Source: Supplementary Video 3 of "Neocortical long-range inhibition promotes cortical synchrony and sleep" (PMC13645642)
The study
The authors study Sst-Chodl cells, a sparse class of inhibitory neurons in the mouse neocortex, recording and manipulating them across sleep and wake states.

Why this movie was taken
It is part of a check of the chemogenetic tool. A head-fixed mouse has a neocortical Sst-Chodl cell expressing an excitatory DREADD (hM3Dq-mCherry) and a GCaMP calcium indicator (brighter when calcium rises). It is filmed after systemic CNO, the DREADD agonist (0.5 mg/kg); Supplementary Video 2 shows the same cell before CNO. Top left: infrared face video, with an inset of the pupil outlined in yellow. Top right: two-photon image of the cell (red border); it is an empty plot in the first frame. Below: scrolling traces of pupil area (%, yellow) and calcium signal (DF/F, red) against time in seconds; the blue line marks the current time, about 3180 to 3380 s. What time zero refers to, the exact mouse line and the spatial scale are not given. Pupil size is used as a measure of arousal.

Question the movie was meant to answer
After CNO, how does the cell's calcium signal behave over time, and how does it relate, if at all, to pupil size?

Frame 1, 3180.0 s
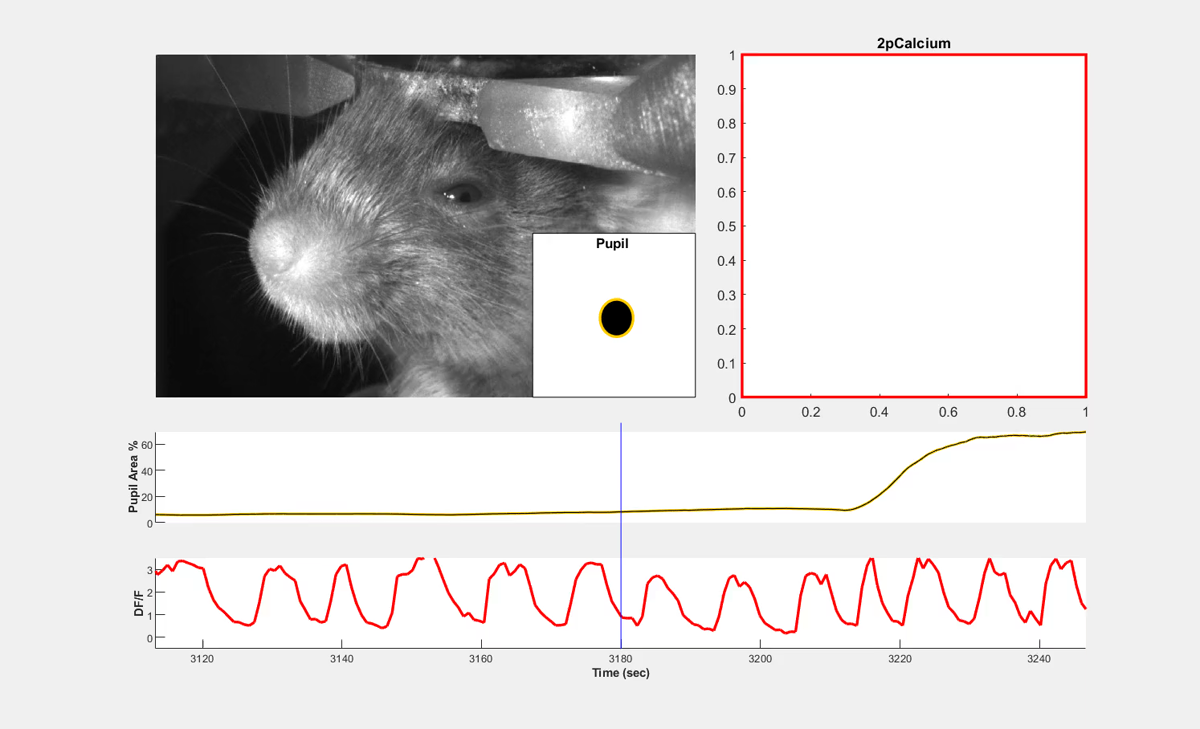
The mouse is in a low-arousal state while its CNO-exposed Sst-Chodl cell cycles repeatedly between high and low calcium. The pupil covers only about 8%, as expected when noradrenergic drive is weak and parasympathetic tone constricts the iris. The eyelids are partly narrowed at this instant, but a small pupil and one lid position cannot distinguish quiet waking from sleep.

Sst-Chodl cells are rare GABAergic neurons, known from other work for long-range axons, nNOS expression and activity linked to sleep (PMC12604857, where they are called type-I nNOS neurons). Normally, synaptic input and neuromodulators should set their firing, and calcium entering during spikes brightens GCaMP. hM3Dq adds an artificial route: CNO activates Gq and phospholipase C, producing IP3, which releases stored calcium, while related signalling can depolarise the cell. The test is whether this drive overrides the cell's usual relation to arousal.

The trace shows calcium waves about every 10–13 s, rising quickly to DF/F 3 or more and falling to about 0.5; the cell is now near a trough, at about 0.9. Such fair regularity could reflect IP3-driven store cycling or rhythmic bursting, which GCaMP cannot separate. The plotted record ahead already shows the pupil dilating from about 3213 s to above 60% while the waves continue, arguing against a simple dependence on pupil-indexed arousal.

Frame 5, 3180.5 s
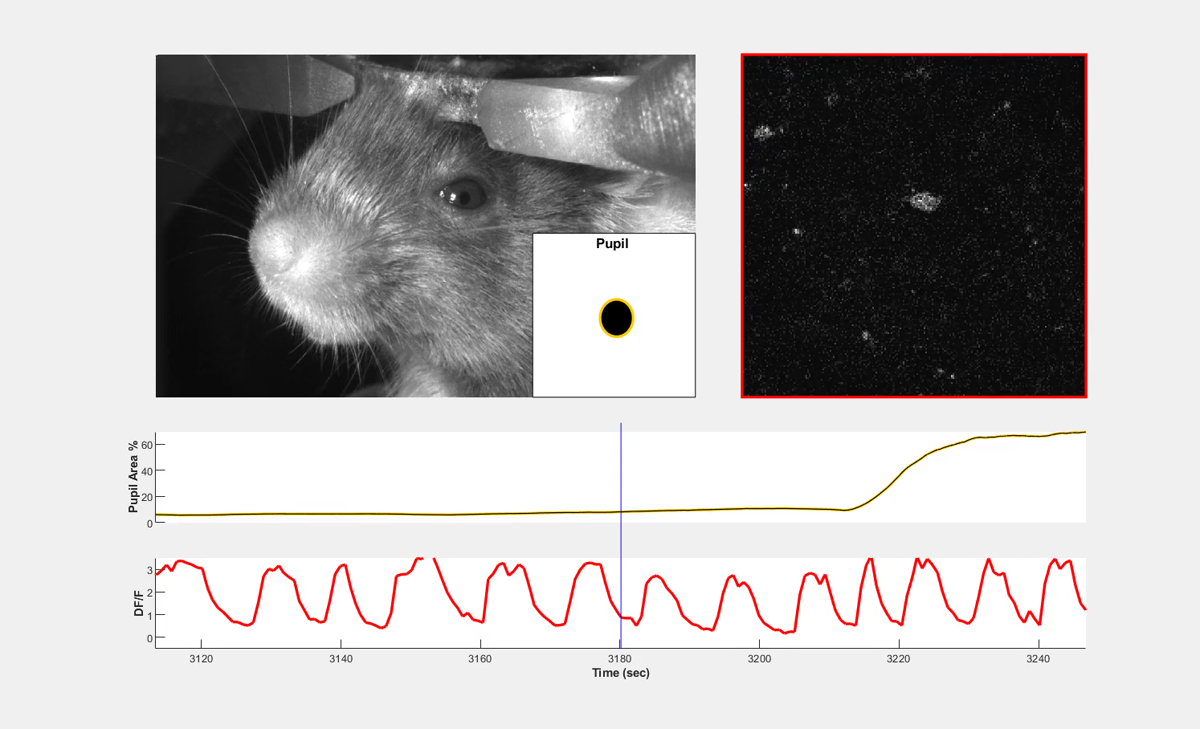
The Sst-Chodl cell is in the quiet phase of its cycle: calcium from the last wave has mostly been cleared, and the next rise has not begun. The two-photon view now shows its likely soma, the grainy oval near the centre, only moderately bright, fitting DF/F near 0.9. Pumps in the plasma membrane and ER (PMCA, SERCA) and the Na/Ca exchanger probably did the clearing, and ER refilling could help set the pause before the next wave. Dimmer small spots nearby may be neurites or other labelled cells; their identity is unclear.

The pupil stays near 8%, so pupil-indexed arousal has not shifted. The eyelids part from their narrowed position in under half a second while the snout stays in place, so this is probably a brief lid movement rather than an awakening.

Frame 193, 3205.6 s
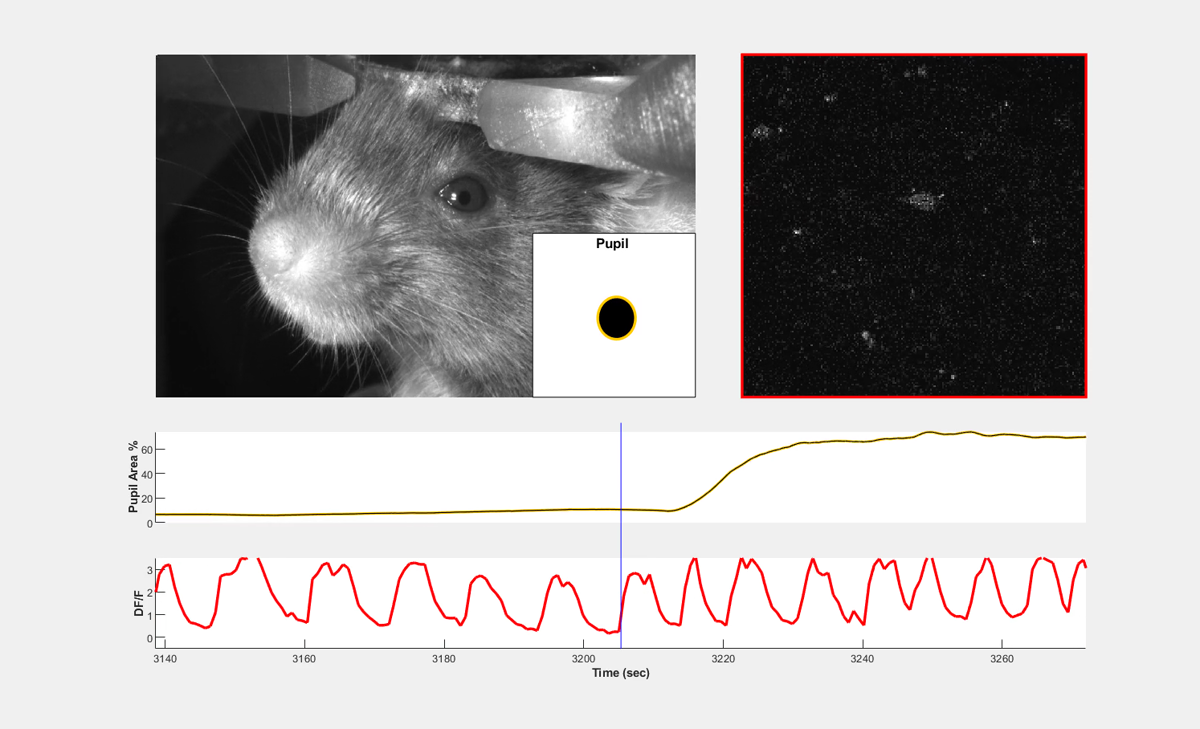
The Sst-Chodl cell completes two more calcium waves, about 11 s apart, while the mouse stays in a low-arousal state; pupil area creeps only from about 8% to 11%. The soma brightens strongly near 3185 and 3197 s, along with short processes at its poles, and fades after each. The small bright spots nearby stay steady, which argues against focus drift or a field-wide change. A fainter neighbour, shaped like a second cell body with a short process, does pulse, but on its own schedule: it brightens near 3185, 3193 and 3200–3201 s, about every 7–8 s, the second time with the main cell at its trough. Two cells keeping different time makes a single shared network pacemaker unlikely here and favours separate drive or pacing in each cell.

Each rise of the main cell takes about 2 s, but decay takes several, as expected if a brief burst or store release loads the cytosol and pumps slowly clear it, with GCaMP's own kinetics adding some delay. These peaks reach only about 2.7, and the trough falls to about 0.2. Receptor drive, store filling or synaptic input may vary between cycles.

The cell is now dim, just as a third wave begins. This rise precedes the dilation by roughly 8 s, so pupil-indexed awakening is not needed to start a wave. The plotted waves become somewhat taller and closer together once the pupil dilates, so arousal may still modulate them.

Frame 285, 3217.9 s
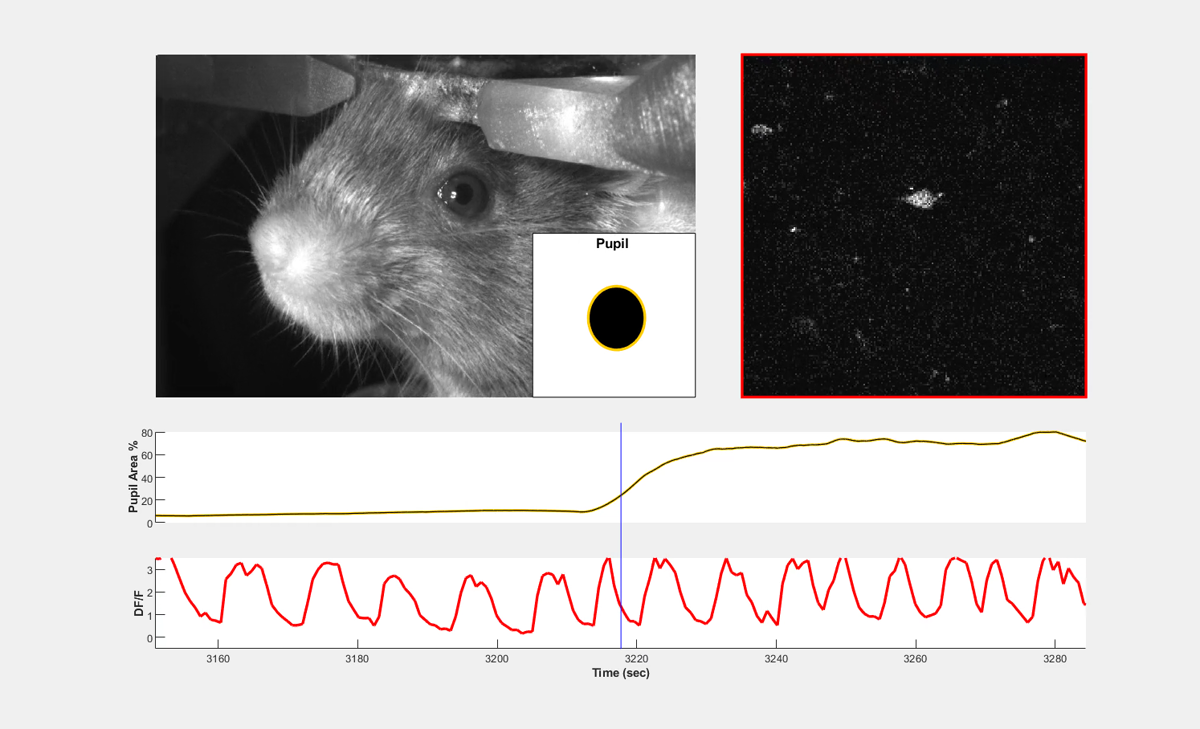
The mouse is now arousing, and its Sst-Chodl cell keeps cycling through the transition. The pupil starts to widen near 3213 s and reaches about 25%. The eye narrows briefly near 3216 s, then reopens wide as the snout and whiskers begin moving. Rising noradrenergic tone and withdrawal of parasympathetic constriction probably drive the dilation. Because the iris lags its nervous drive by about a second in other work (PMC5105162), the brain may have begun arousing slightly earlier.

The soma completes the wave that began near 3205 s, then starts another near 3214 s, after about 8–9 s rather than 11. This wave reaches the plotted limit of about 3.5 but is briefer, and calcium has already fallen to about 1.5 while the pupil still widens. So calcium does not simply follow pupil size in either direction. The cell and the small spots shift sideways together slightly once the face moves, but the wave peaks before that shift, so motion did not produce it. Arousal-linked input may have advanced this wave on top of receptor drive, but one coincidence with an ongoing rhythm cannot establish that. The fainter neighbour also brightens near 3215–3216 s, but that falls where its own 7–8 s rhythm would place it.

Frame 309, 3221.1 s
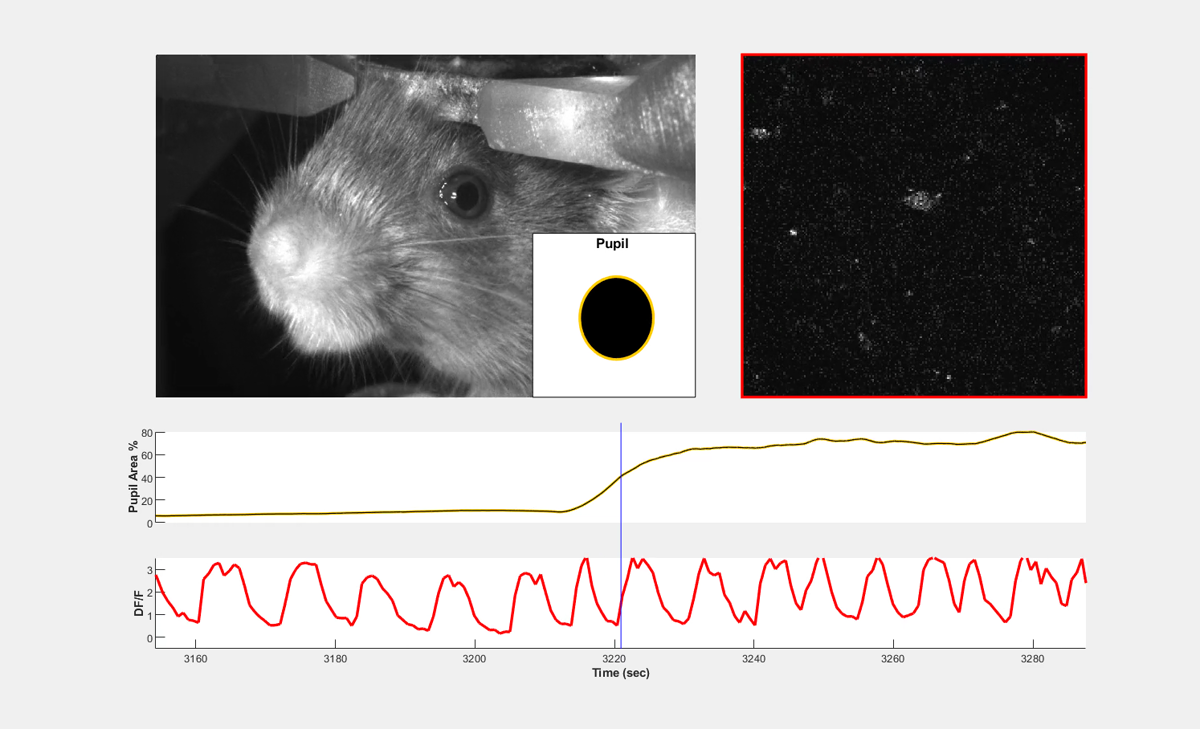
The mouse moves further into arousal while its Sst-Chodl cell finishes one calcium wave and starts another. Pupil area climbs steadily from about 25% to 41%. The snout shifts repeatedly, and by the end the mouth and whisker pad have changed shape and the whiskers sweep back, so facial motor output now supports the pupil's report of arousal.

During most of this dilation, the cell's calcium goes the other way, falling from about 1.5 to 0.6 as the soma dims. Clearance therefore continues despite rising arousal, which argues against calcium being a simple readout of pupil-indexed state. The trace turns upward near 3220.6 s, although the soma still looks dim, because the two-photon picture is refreshed only about every 0.6 s and trails the trace.

This onset comes only about 7 s after the last, compared with 9 s and 11 s before. Arousal-linked input could be shortening the pause by adding depolarisation to the hM3Dq drive, or this could be ordinary variability; the plotted intervals ahead range from about 7 to 10 s at a large pupil, so they neither keep shortening nor return to 11 s.

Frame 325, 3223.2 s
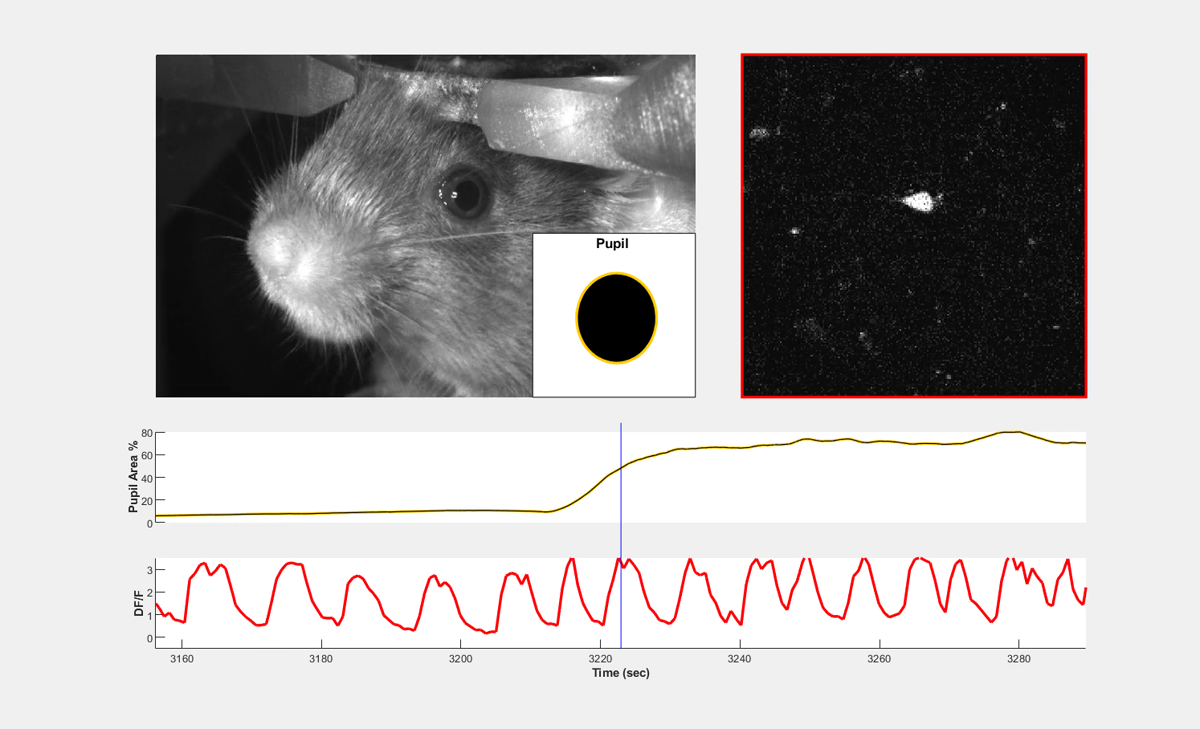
The Sst-Chodl cell now enters the high-calcium phase of its cycle as the mouse continues to arouse. Its soma goes from dim to intensely bright within about 1.5 s, with the tapered ends filling in, while DF/F climbs to about 3.4, close to the plotted limit, and just begins to dip. The small bright spots nearby do not brighten with it, so the increase is not a field-wide effect, although the fainter neighbouring cell brightens modestly at about the same time.

The full rise takes about 2 s, as in the low-arousal waves, so the loading step, whether a spike burst or store release, probably works similarly in both states. The peak stands above the 2.7 or so of the low-arousal waves, so the calcium load may be larger, though the slight tissue shift at arousal could also have changed how well the soma is in focus.

The pupil widens more slowly, from 41% to about 49%, and the mouth and whiskers keep moving. Calcium and pupil now rise together, having moved oppositely just before: their short-term relation depends on the phase of the cell's rhythm.

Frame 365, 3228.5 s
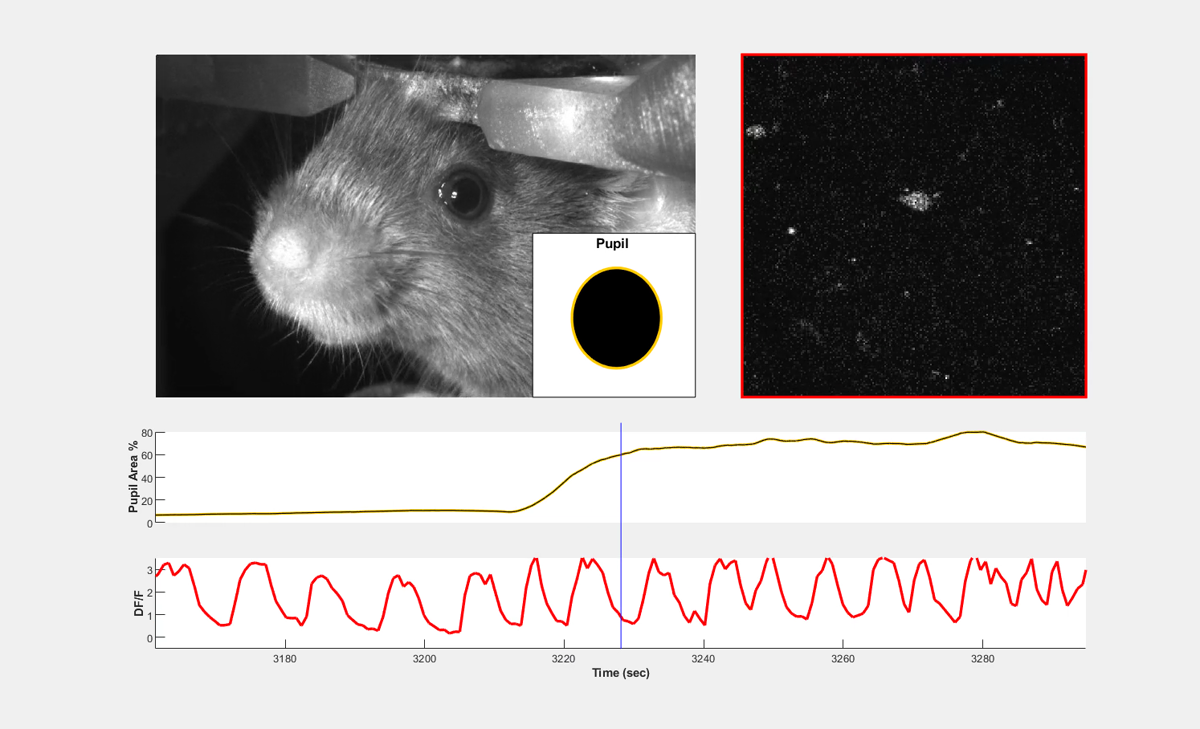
The Sst-Chodl cell completes the falling phase of its calcium cycle while the mouse stays aroused, so clearance again proceeds against a rising pupil. DF/F briefly dips to about 3.2, rebounds close to the plotted limit near 3224 s, then falls to about 0.9. A second spike burst or store release probably refilled the cytosol before pumps gained the upper hand. The soma stays bright until about 3225–3226 s, then dims to a grainy oval, while a nearby spot remains bright, so focus loss is unlikely.

The fall takes about 3–4 s, broadly as in the low-arousal waves, giving no clear sign that arousal alters clearance.

The pupil still widens, from about 49% to 60%, but more slowly, roughly 2% per second against 5% earlier, as the iris approaches its plateau. Snout and whisker movements continue, consistent with sustained waking rather than a fleeting arousal.

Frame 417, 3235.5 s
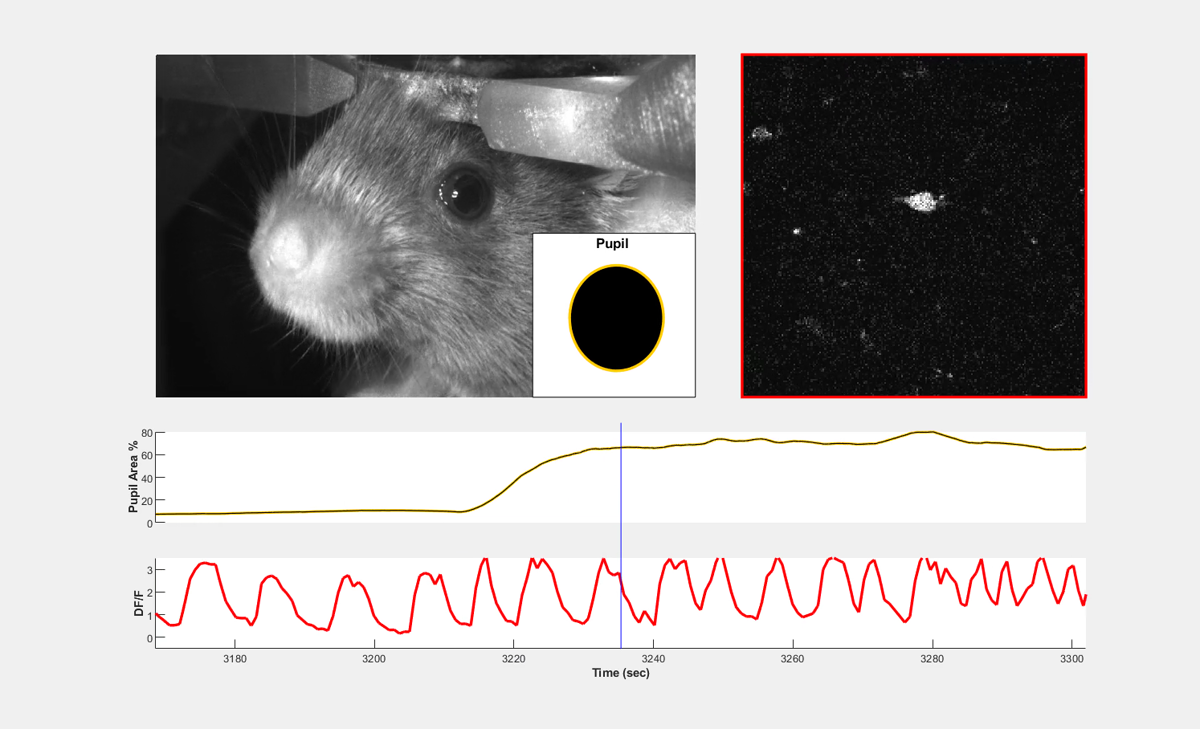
The Sst-Chodl cell produces another calcium wave while pupil-indexed arousal is almost level, so changing arousal is not needed to drive its rhythm. The pupil widens only from about 60% to 66% and flattens near 3231–3232 s, whereas DF/F bottoms at about 0.6 near 3230 s and reaches about 3.4 near 3233 s. The soma brightens accordingly and its tapered ends fill in, while the small bright spots do not flare. The fainter neighbouring cell peaks at nearly the same time, so the two may share some input here, or their separate rhythms may simply coincide.

This onset comes 9–10 s after the last, so the 7 s interval was not the start of a steady acceleration.

After its peak, calcium pauses near 2.8 for about a second before falling to roughly 2.4–2.6. Residual spiking or continued store release probably offsets clearance briefly, as in the previous double-peaked wave.

The snout and whiskers move during both trough and peak, so the mouse remains active and calcium shows no obvious lock to facial movement.

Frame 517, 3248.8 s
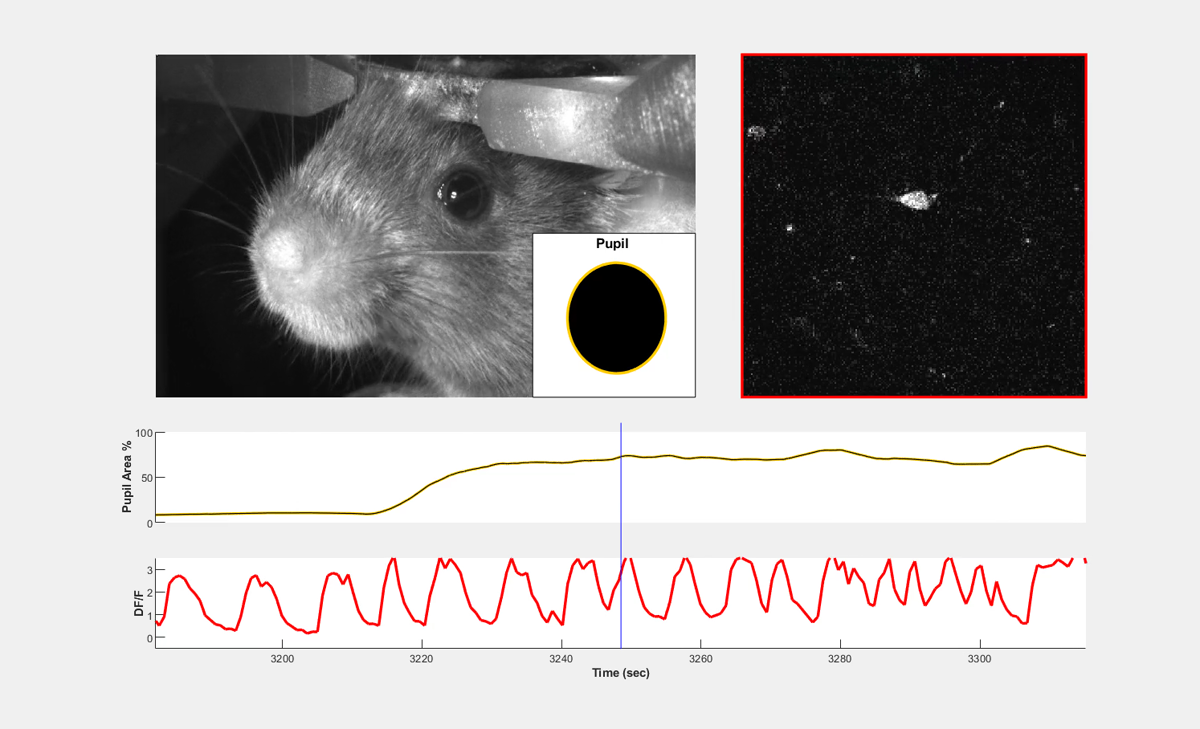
The Sst-Chodl cell runs through one full calcium wave and starts another while the mouse stays aroused, but its rhythm is now less even. The soma fades to a dim, grainy oval by 3240 s, after DF/F makes a small bump to about 1.1 near 3239 s that does not grow into a wave, perhaps a few spikes or a failed store release. The fainter neighbouring cell brightens fully at about the same moment, so any shared input was enough for one cell but not the other. DF/F then climbs from about 0.6 to a double peak near the plotted limit by 3244 s, falls only to about 1.3, and turns up again near 3247 s.

Successive onsets are therefore about 10 s and then 6–7 s apart. The short interval comes with the pupil near its plateau, so a quick cycle does not need a major dilation. Incomplete clearance suggests the cell was re-excited early, by synaptic input or receptor drive.

The pupil stays at about 66–70% through the first wave and reaches about 73% during the second, so the two show no consistent coupling. The cell and nearby spots shift together slightly, probably from brain movement, which does not explain the soma's selective brightening.

